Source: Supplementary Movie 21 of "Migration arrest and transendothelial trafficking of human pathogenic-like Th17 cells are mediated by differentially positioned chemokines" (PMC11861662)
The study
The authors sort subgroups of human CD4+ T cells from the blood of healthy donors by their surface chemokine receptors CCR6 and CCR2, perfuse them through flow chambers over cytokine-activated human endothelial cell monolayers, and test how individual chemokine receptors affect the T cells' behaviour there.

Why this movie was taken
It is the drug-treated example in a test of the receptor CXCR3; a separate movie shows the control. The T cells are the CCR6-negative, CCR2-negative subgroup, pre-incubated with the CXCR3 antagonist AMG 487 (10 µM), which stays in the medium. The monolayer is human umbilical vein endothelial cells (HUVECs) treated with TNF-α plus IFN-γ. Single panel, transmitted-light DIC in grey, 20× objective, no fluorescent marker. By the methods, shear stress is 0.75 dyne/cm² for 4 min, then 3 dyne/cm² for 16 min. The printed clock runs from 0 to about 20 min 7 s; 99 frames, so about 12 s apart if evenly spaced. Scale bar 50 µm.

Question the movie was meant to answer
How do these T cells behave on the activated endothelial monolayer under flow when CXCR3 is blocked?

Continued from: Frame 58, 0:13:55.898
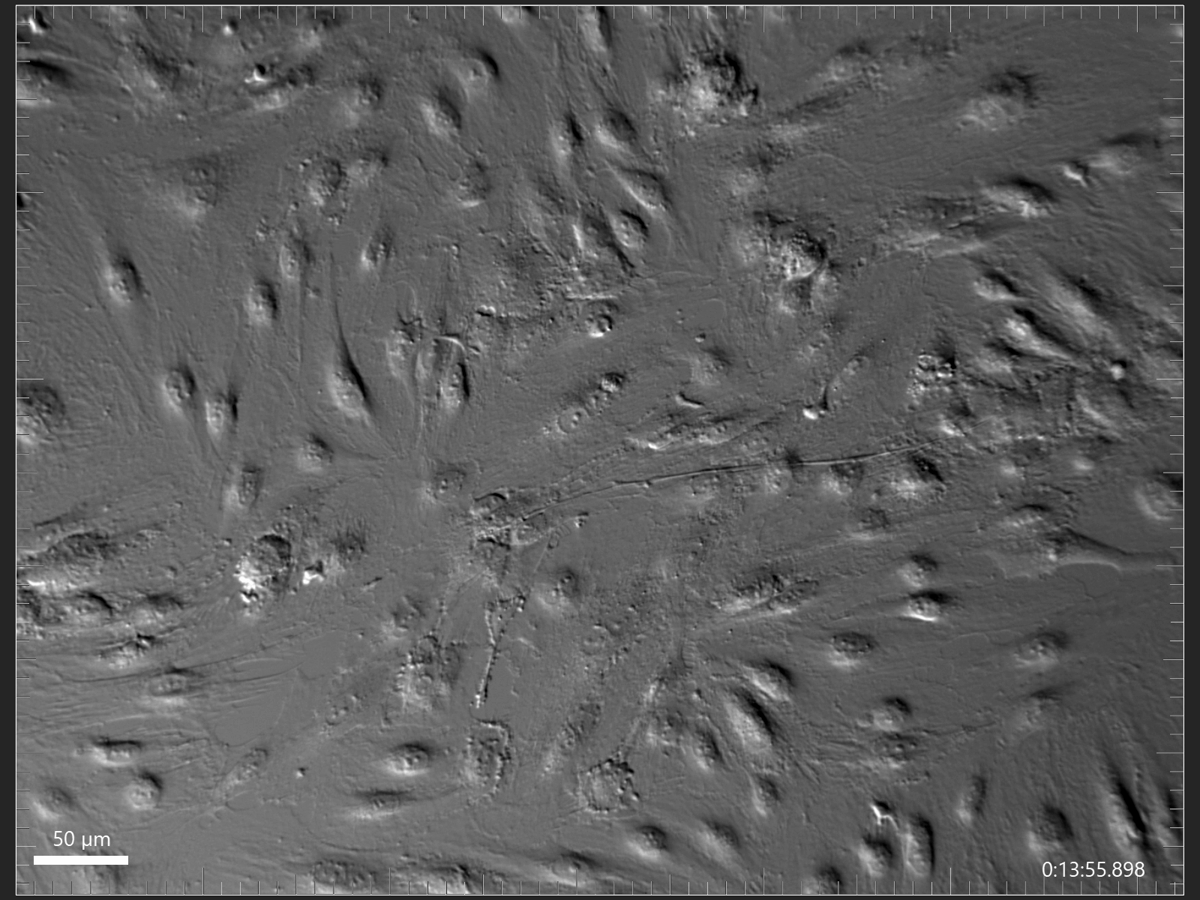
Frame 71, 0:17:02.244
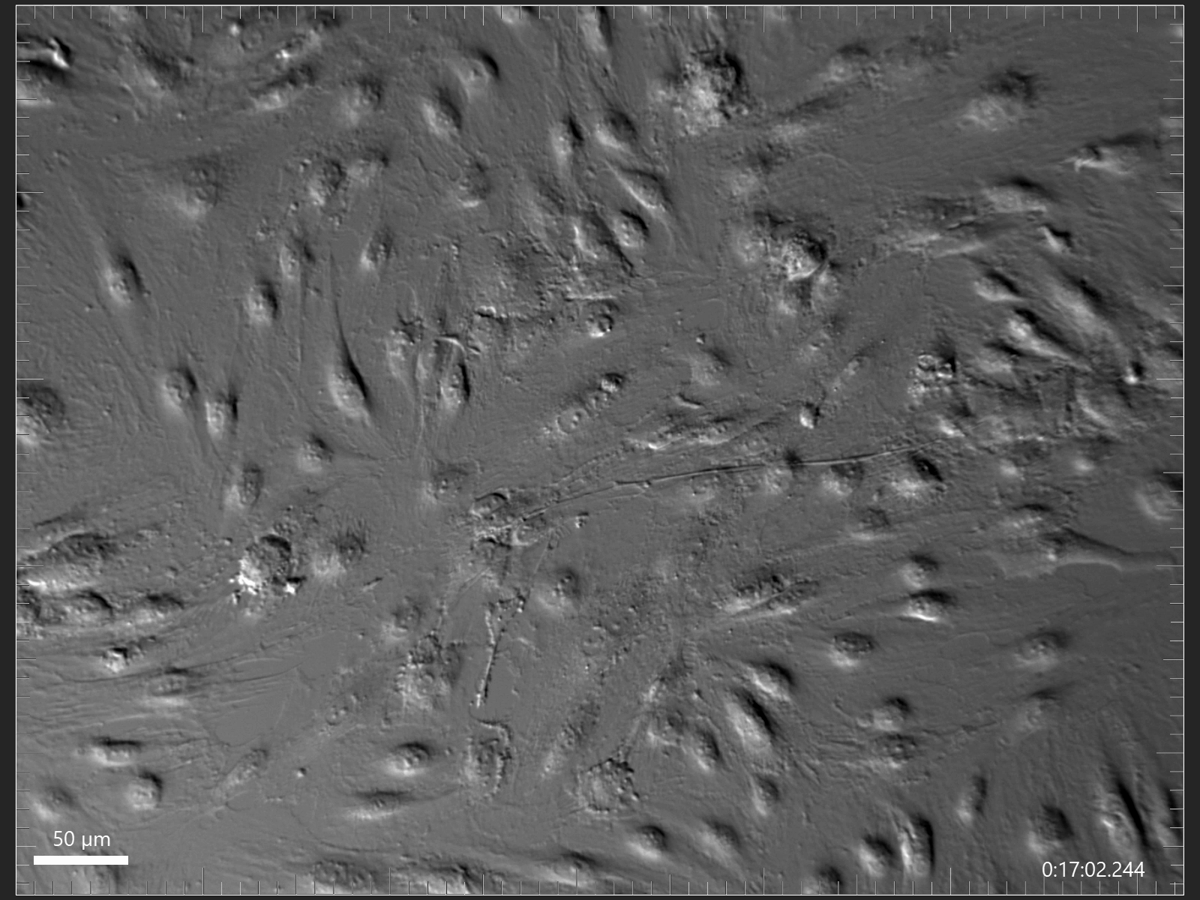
The attached T cells remain motile at 17 minutes, so CXCR3 blockade has not exhausted their adhesion or polarity, and evidence for crossing is still equivocal. Beside the long upper-right endothelial cell, a T cell hard to separate from the endothelial nucleus becomes distinct and elongated by 15:37, then moves about 12 µm beyond it by 17:02, near 9 µm/min. The right-hand-cluster cell dims around 14:54–15:37 but is bright again by 16:20, while nearby endothelium keeps its contrast; dimming alone is clearly a poor sign of diapedesis here.

The best candidate is at the top granular endothelial cell, where the T cell that began dimming at 13:56 fades among the granules by about 16:35. It could be slipping beneath that cell or lying flat against it. The branched lower-right cell contracts and moves onto an adjacent endothelial cell by 15:37, but its raised edge can still be followed along the nucleus at 17:02. The ridge over the elongated lower-right endothelial cell likewise moves across its nucleus, as a T cell crawling over or under it would. The upper-right-edge cell slows and spreads into low, ragged projections. Near the left granular cells, a T cell crawls about 12 µm until it lies against its granular neighbour, suggesting active local searching rather than passive drift.

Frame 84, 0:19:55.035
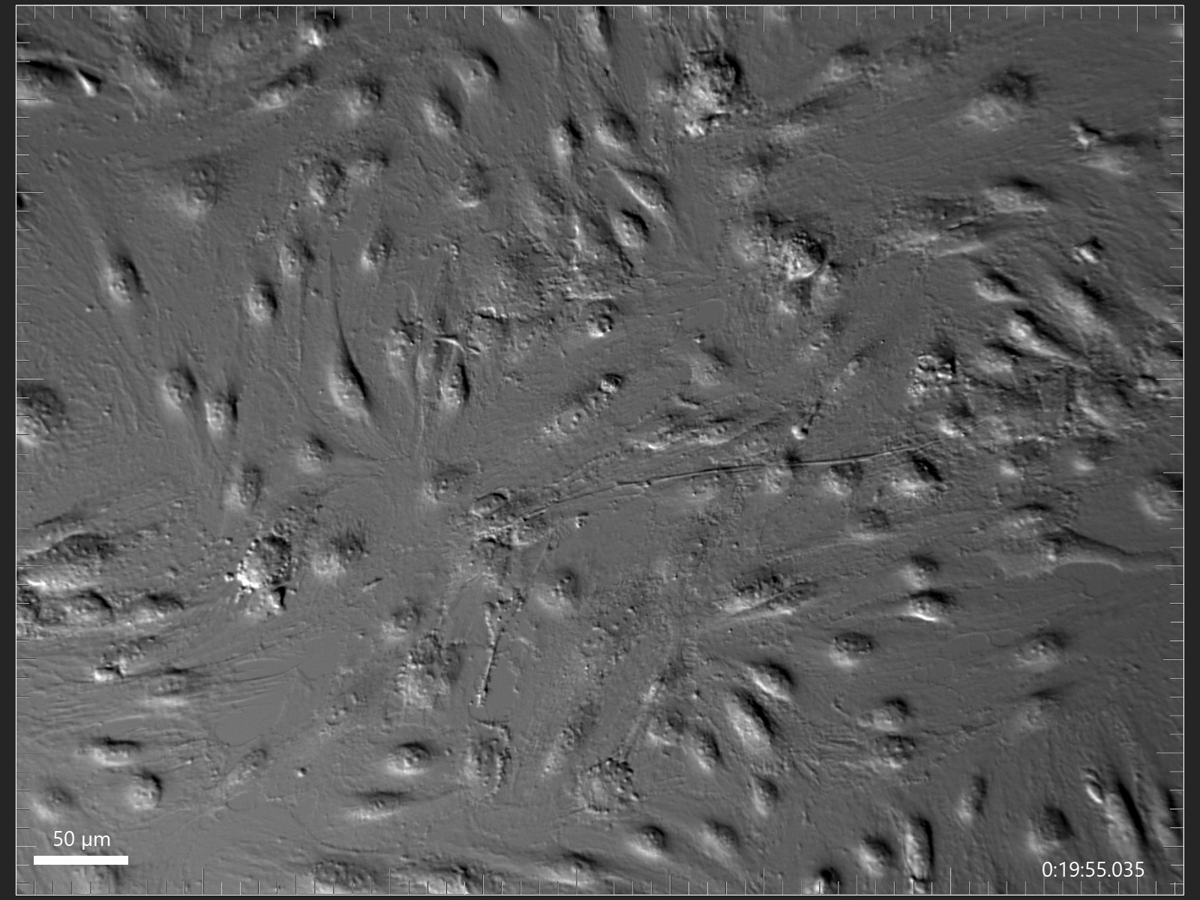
The attached T cells keep crawling and reshaping near the end of the run, so integrin-based adhesion and actin-driven motility probably outlast about 16 minutes of higher shear despite AMG 487. Beside the long upper-right endothelial cell, a T cell moves about 18 µm (6 µm/min), branching by 18:24 and becoming wedge-shaped by 19:33. The upper-right-edge cell retracts its low projections and pulls clear of an endothelial nucleus by 19:55, so its spreading was probably apical probing.

Several candidate crossings now weaken. At the elongated lower-right endothelial cell, the T cell seen as a ridge turns refractile from 18:39 and crawls off the nucleus. The formerly branched cell reappears at the far end of its neighbour's nucleus by 19:06. An angular outline, probably the faded T cell, shows at the lower margin of the top granular cell by about 19:06; the T cell at the left granular cell fades near 18:00 and is distinct again by 19:20. Each may have flattened or been partly covered, then re-emerged.

The right-central T cell keeps a bright body of about 30 µm² as it creeps on, drawing its strand behind it, so it gives no sign of insertion. The right-edge cell dims again and remains unresolved. A round body present since the start, T-cell-sized but never spreading, disappears between 17:44 and 17:57, so weakly held objects can still be swept away.

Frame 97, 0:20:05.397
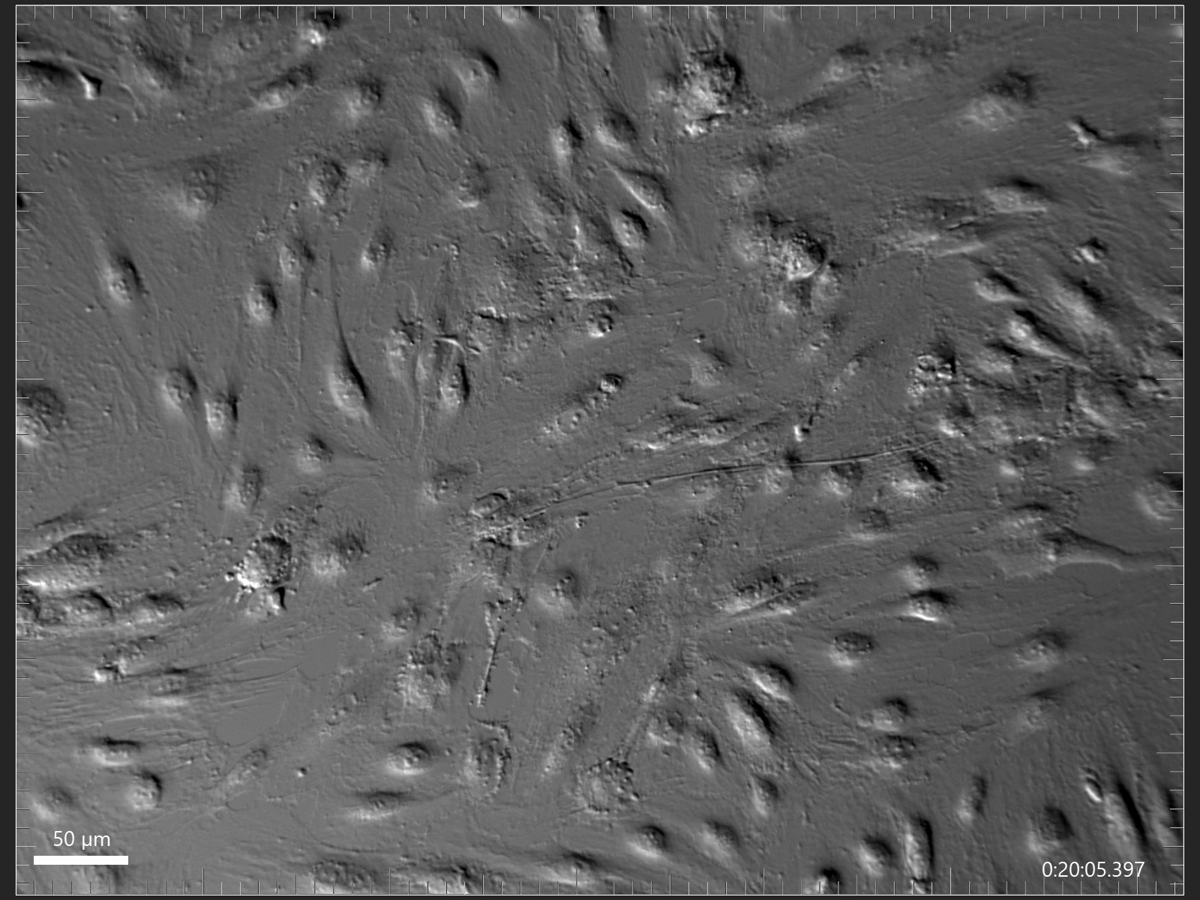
The attached T cells are still firmly held in the last ten seconds, and little else changes. Images now come about every 0.8 s, fast enough to show a slowly rolling cell. I see none, which supports stable arrest rather than rolling among these survivors. Cells in free transit at 3 dyne/cm² could still cross between images.

The T cell near the upper-right endothelial cluster shifts only a micrometre or two and changes its outline slightly, while the upper-right-edge cell and the two upper-left T cells subtly reshape their margins. That is what crawling at several micrometres per minute should give over this time, probably with actin still turning over at the cell margin.

The right-central T cell keeps its bright body and the strand behind it, with no sign of sinking into the endothelium. The right-edge cell stays dim and uninterpretable. No T cell visibly completes crossing or detaches here.

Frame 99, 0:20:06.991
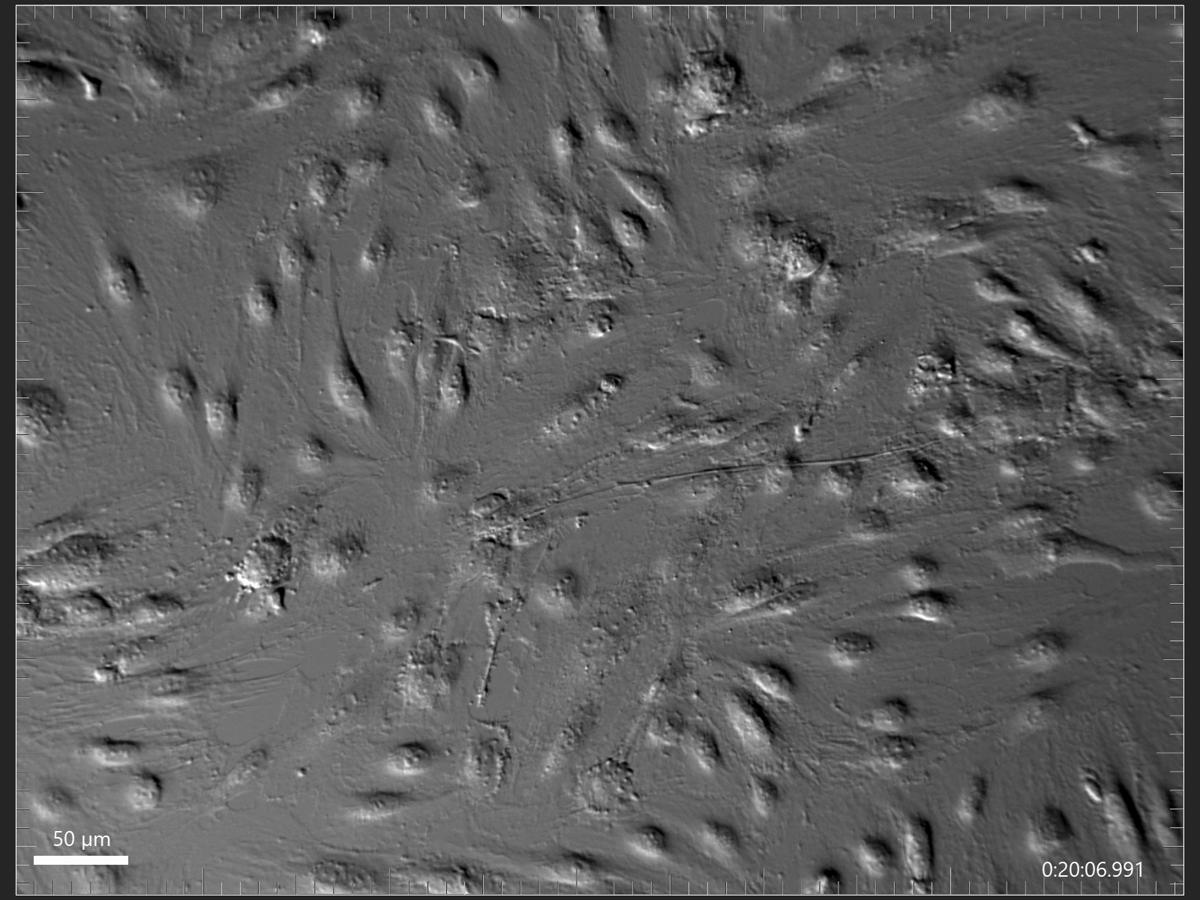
The attached T cells do not visibly move or change shape over these last 1.6 seconds. At the 4–8 µm/min seen earlier, a crawling T cell would advance only about 0.1–0.2 µm, too little to see here, so this stillness does not mean they have stopped crawling. It does mean that none is rolling or slipping at 3 dyne/cm²: the cells at the upper-right edge and beside the granular endothelial cells keep their positions and outlines. The right-edge cell that had dimmed stays low in contrast, leaving its crossing unresolved.

The run therefore ends with a minority of T cells firmly held despite AMG 487, probably by integrins activated through other receptors or residual CXCR3 signalling. Arrest, spreading and crawling remain possible under blockade, while no crossing is demonstrated. Whether CXCR3 normally makes any of these steps more frequent needs matched control fields and cell counts.

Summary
Cytokine-activated endothelium typically captures T cells through selectins and VCAM-1, then presents chemokines that switch on integrins for arrest, spreading and crawling. Here the CXCR3 input was blocked. The monolayer began nearly bare. T cells arrived in bursts from about 41 s, with roughly eighteen over it at 2:03, most passing or contacting it briefly. About nine arrested, the first at about 55 s, and some spread 15–40 s later. Around the scheduled shear increase (3:54–4:10), the passing round cells disappeared within one frame interval and few new cells settled, but all seven T cells already arrested by 3:40 held on. One later crawled out of view, three others crawled in, and one may have slipped about 39 µm and re-arrested (8:43–8:58). The attached cells polarised and crawled, mostly at 2–8 µm/min, until the end at about 20:07. Several dimmed or merged with endothelial cells and then became distinct again, which undercut apparent crossings. Their hold and motility probably reflect integrins activated through other receptors or residual CXCR3 signalling, with actin-driven remodelling; none of these molecules was visible.

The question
This movie answers the question partly. With CXCR3 blocked, some CCR6-negative, CCR2-negative T cells still arrest (0:55–4:10), withstand the higher shear, and polarise and crawl (6:11–19:55). The last 12 s, imaged about every 0.8 s, show no slow rolling among the survivors. None clearly crosses the endothelium: candidates at the lower right and at two granular endothelial cells re-emerged by 19:20, and the right-edge cell ended dim and unresolved. The matching control movie also shows a handful of attached cells that crawl, dim and recover, so one field of each cannot reveal the drug's effect. In STING-deficient endothelium, CXCL10 fell and T cells adhered normally but transmigrated less (PMC8410041); a main role for CXCR3 in crossing would fit that, but is not shown here. DIC depth is ambiguous, and a verdict needs counts of arrest, detachment and crossing across matched fields.

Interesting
1. One T cell, arrested by about 4:10, stayed round and elongated only by 6:11, whereas others spread within 15–40 s. Arrest and polarisation may need different signals or signal strengths. The delay is fairly certain; its cause is a guess. Timing many cells with and without AMG 487, and with pertussis toxin to block Gαi, would test it.

2. Attached T cells faded and then became refractile again, most clearly in the right-hand cluster (14:54–16:20) and at the elongated lower-right endothelial cell (11:00–18:39). This may be apical probing, or passing partly beneath an endothelial cell and back. I am confident of the reversals, less so of the mechanism. Fluorescent T cells with labelled VE-cadherin, imaged confocally, would separate these.

3. Several T cells lodged or lingered beside granular endothelial cells, and one crawled up against such a cell by 17:02, though two others left theirs. Stressed cells might present more adhesion molecules or chemokines, or simply shelter T cells from flow. Confidence is low, with few cells and no random comparison. Mapping arrest sites against ICAM-1, VCAM-1 and CXCL10 staining and viability dyes would test it.

